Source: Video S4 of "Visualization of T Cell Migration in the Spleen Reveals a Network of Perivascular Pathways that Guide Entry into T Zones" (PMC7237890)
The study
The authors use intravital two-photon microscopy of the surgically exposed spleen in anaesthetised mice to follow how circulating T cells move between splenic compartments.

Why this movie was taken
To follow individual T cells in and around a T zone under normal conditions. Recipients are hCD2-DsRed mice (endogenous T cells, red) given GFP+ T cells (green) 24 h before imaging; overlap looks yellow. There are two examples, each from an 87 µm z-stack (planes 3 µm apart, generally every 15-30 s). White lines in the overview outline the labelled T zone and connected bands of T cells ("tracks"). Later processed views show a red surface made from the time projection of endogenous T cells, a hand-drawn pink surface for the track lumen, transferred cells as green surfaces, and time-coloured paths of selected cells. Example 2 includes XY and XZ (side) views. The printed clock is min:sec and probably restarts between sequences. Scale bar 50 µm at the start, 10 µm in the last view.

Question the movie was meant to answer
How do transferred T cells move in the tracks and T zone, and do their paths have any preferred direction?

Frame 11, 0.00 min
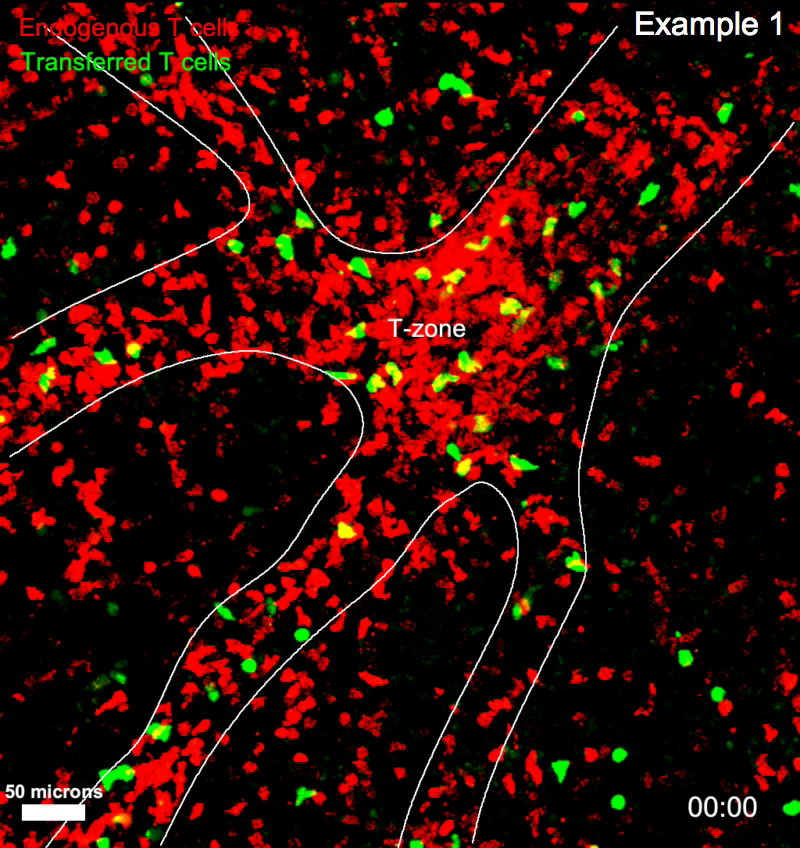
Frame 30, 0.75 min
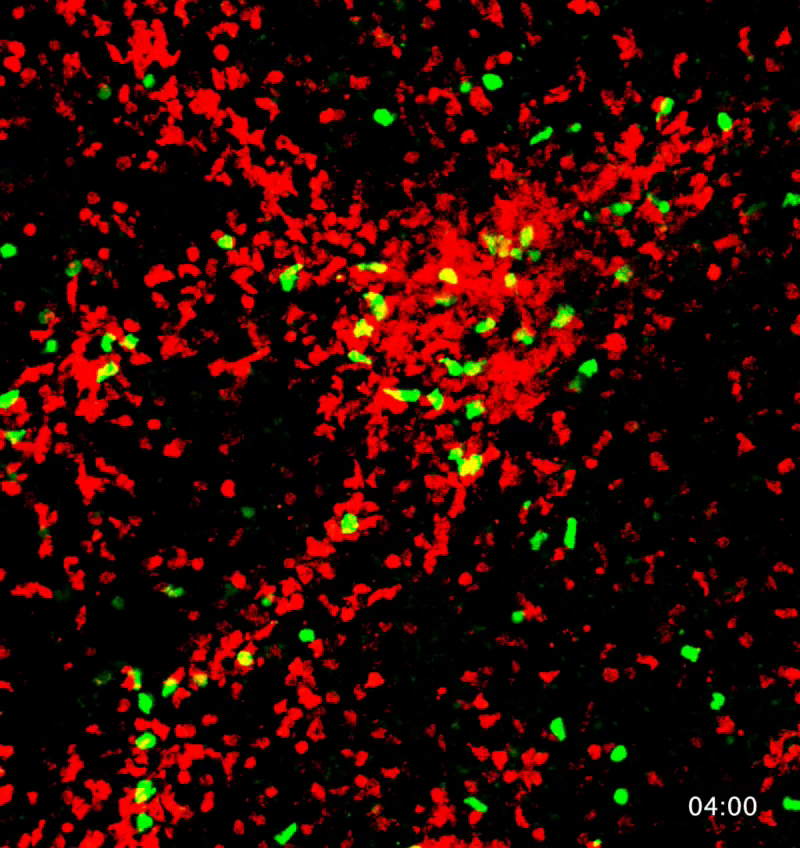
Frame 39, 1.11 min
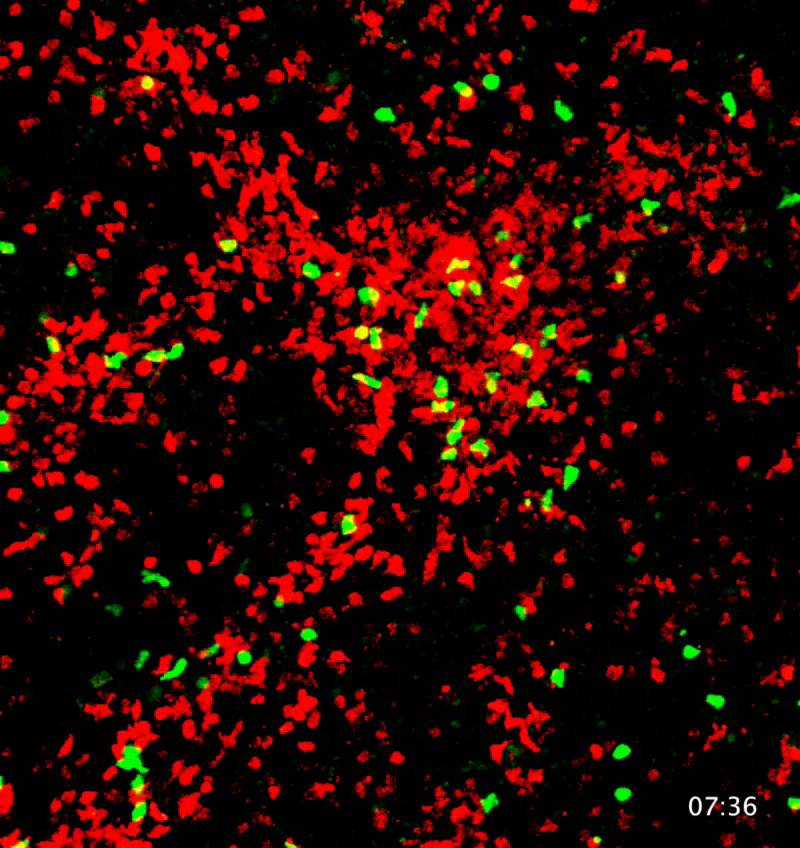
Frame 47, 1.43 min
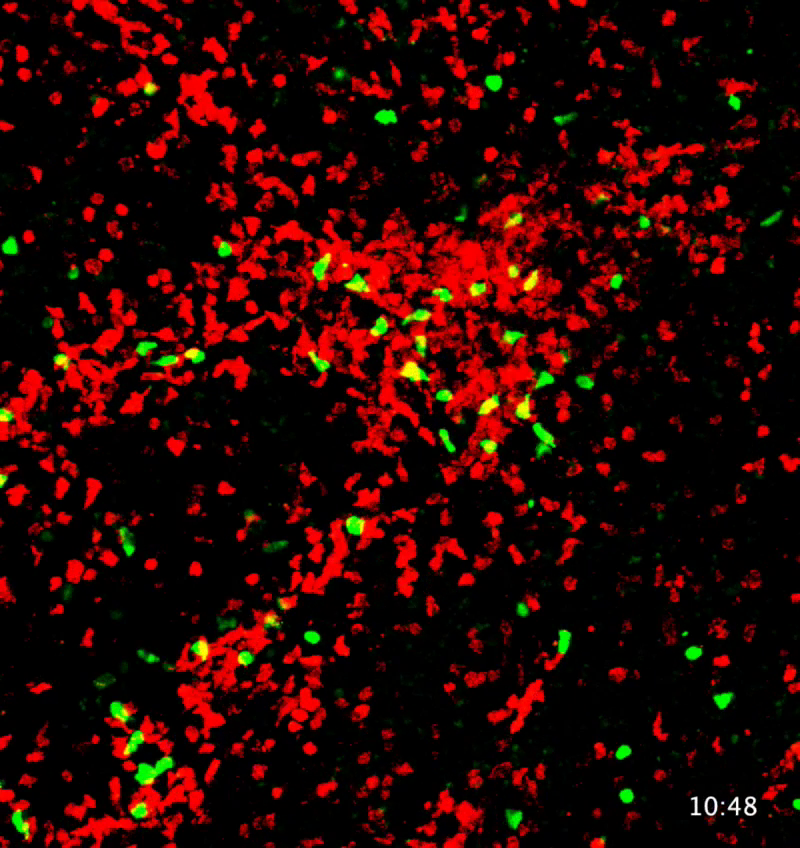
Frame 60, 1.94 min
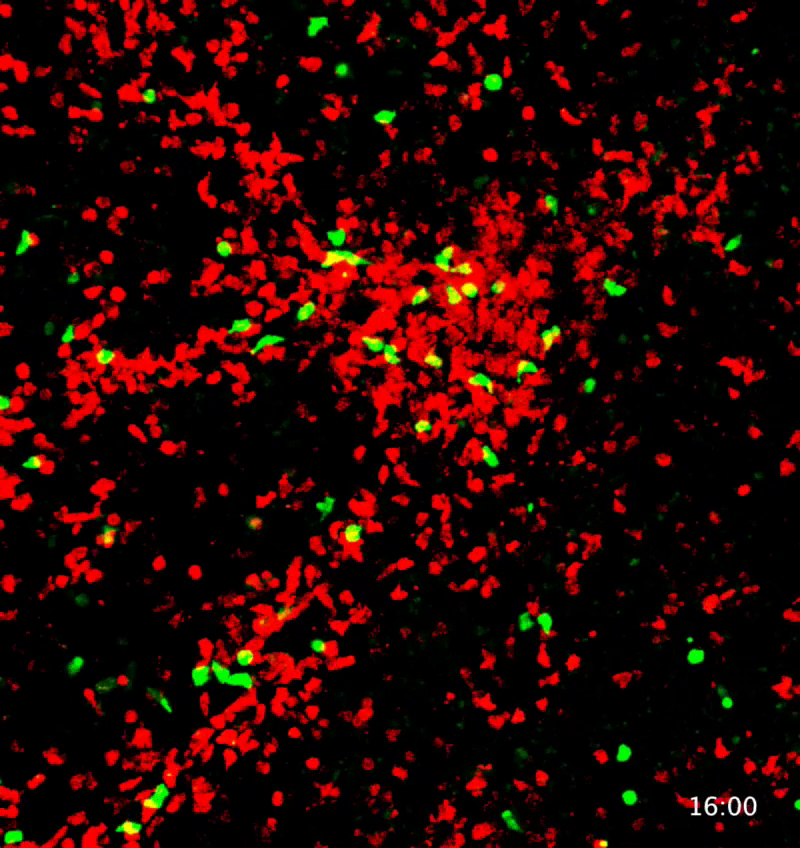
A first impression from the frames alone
Transferred T cells bunch at the track's outer end, disperse, then bunch there again. From 00:00 to about 11:12 on the printed clock, several GFP+ cells sit stacked at the outer end of the long track. By 15:12-20:24 the group has thinned, with cells spread farther along the track. Around 26:24-31:12 GFP+ cells are again gathered near the same place. Endogenous T cells fill the whole track, so the crowding is specific to one spot. Inference: this may be an entry or holding site, for example where blood-delivered T cells reach the sleeve and wait before polarising, so that traffic comes in batches. Chance clustering and cells arriving from another depth remain possible.

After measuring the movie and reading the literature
Repeat T cell crowd fits chance, same cells
A few transferred T cells do gather, thin out and gather again at one stretch of one spleen entry track, but by eye all three cells of the second group were already in the first, and the crowding is no greater than a test of independently moving cells predicts.

T cells reach the splenic T zone along sleeves around blood vessels. The first reader saw transferred cells crowd at the outer end of one sleeve, disperse and crowd again, and suggested a holding site that releases batches.

What could not be tested comes first: depth, vessels and other tracks. The case is one stretch of one track in one mouse.

The crowding is real. In the stretch 60-120 µm from the image edge, green signal is about 4-5 cell equivalents for the first 12 min, falls to about 2 and returns to 3-4 at about 24-32 min. Counts of followed cells agree: up to 4, then 1, then 3. Drift and bleaching are too small to make this. The "outer end" is where the view stops.

The batch reading finds no support in identity. Of five cells at the spot at frame 46, one (V) goes on inward. W moves inward in contact with it, then comes back some 50 µm. X meanders, Y backs outward and returns, and U loops outside the track and rejoins. By eye the second crowd is W, X and Y, 3 of 3 from the first. No cell appeared suddenly near the spot after frame 46, by a test that catches U appearing at frame 42 at two of three thresholds. Two results weigh against certainty: U shows that cells can arrive from another depth, and automatic links reach back unbroken in only 15-21% of cases, with none leading elsewhere.

Timing gives no support either. Shifting each of 16 paths in time gave as many close pairs as observed (156 and 156, p=0.49), and the count at the spot fluctuates less than the shifted average (p=0.88). Planted batches of four or five were detected clearly, three only by pairs, two not at all, so small batches cannot be excluded. Another stretch fluctuates as much.

What remains is that this stretch holds the most green cells, relative to red as well. That could be a dwell site, or just five cells. Inward movement there is still clear (3.0 µm/min, CI 1.8-5.1), and a weaker bias in the outer part is not shown.

The paper's Fig 2D already plots paths for this field, including the outer tangle and the off-track loop, and its 82% one-way figure leaves room for reversals. Fig S2 shows further tracks without a count over time. Crawling around the entry vessel is known in lymph nodes (PMC9715433). The observation stands; batches are not supported; the cell paths behind it are already plotted.

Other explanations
1. Batches of new arrivals from blood (reader's reading), under 7%. For: the spot is crowded twice; 1 cell (U) appears from dim to bright around frame 42. Against: by eye 0 of 3 cells in the second crowd are new; 0 sudden newcomers after frame 46; no synchrony above chance, though batches of 2 would be missed.
2. A preferred dwell site without batching, about 20%, compatible with the lead explanation. For: highest green occupancy and green/red ratio on the track; 3 cells return there. Against: the time-shift test keeps each cell's positions and so cannot test site preference; about five cells; no vessel or stromal label. Red is also dense there (16.9, similar to 17.1 at 180-240 µm).
3. Cells stacked at unrelated depths, about 20% as a partial contributor. For: one projection, no z data for this track; U changes brightness. Against: contacts with joint movement (V-W frames 52-57; W-Y frames 80-85).
4. Social attraction between cells, about 5%. For: V and W travel in contact. Against: pair count equals chance.
5. Drift, bleaching or display artefact, under 3%: drift is about 14 µm in total and intensity change is slow.

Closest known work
PMC7237890 (source, opened): nearest; same cells, paths plotted and one-way movement quantified; differs in having no bunching analysis. PMC9715433 (opened): lymph node T cells crawl within the perivascular channel around high endothelial venules before exiting, at shared exit hot spots, and it cites earlier 'perivascular trapping'; same idea of dwelling around a vessel at entry, different organ and vessel. PMC13721799 (opened passages): spleen 3-photon imaging, most white pulp cells meander; the passages read did not describe bunching on tracks. PMC4334969 (not opened, abstract opening only): drift and directional analysis of T cells in lymph nodes. No paper on batch entry on splenic tracks came up in 6 searches. Left as new: only the count over time at one stretch, which does not exceed chance.

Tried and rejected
Automatic single-cell linking broke at contacts; fragments were stitched using sheets checked by eye. A sweep of 108 linking settings did not rescue it: 15-21% unbroken. A first pair test on unstitched tracks (101 observed, 116 expected, p=0.76) undercounted merged cells and was replaced. The maximum-count measure failed its own positive controls. Phase correlation on red gave an inconsistent cumulative drift, so stationary cells were used. Green-red correlation at 60-120 µm is 0.29, similar to 0.39 at 180-240 µm and lower than 0.46 at 40-100 µm, giving no clear sign that endogenous cells bunch along. A gradient of inward bias was not established: 0.3 µm/min at 0-60 µm (CI -2.4 to 6.9), 3.0 at 60-120 and 5.8 at 240-360, but 2.1 [0.9-4.3] at 0-120 against 4.7 [0.8-7.4] beyond; the 60-120 stretch itself has a clear inward drift (CI 1.8-5.1), against a pure holding site. Maximum projections of the integrin-block movie were too dense to score.

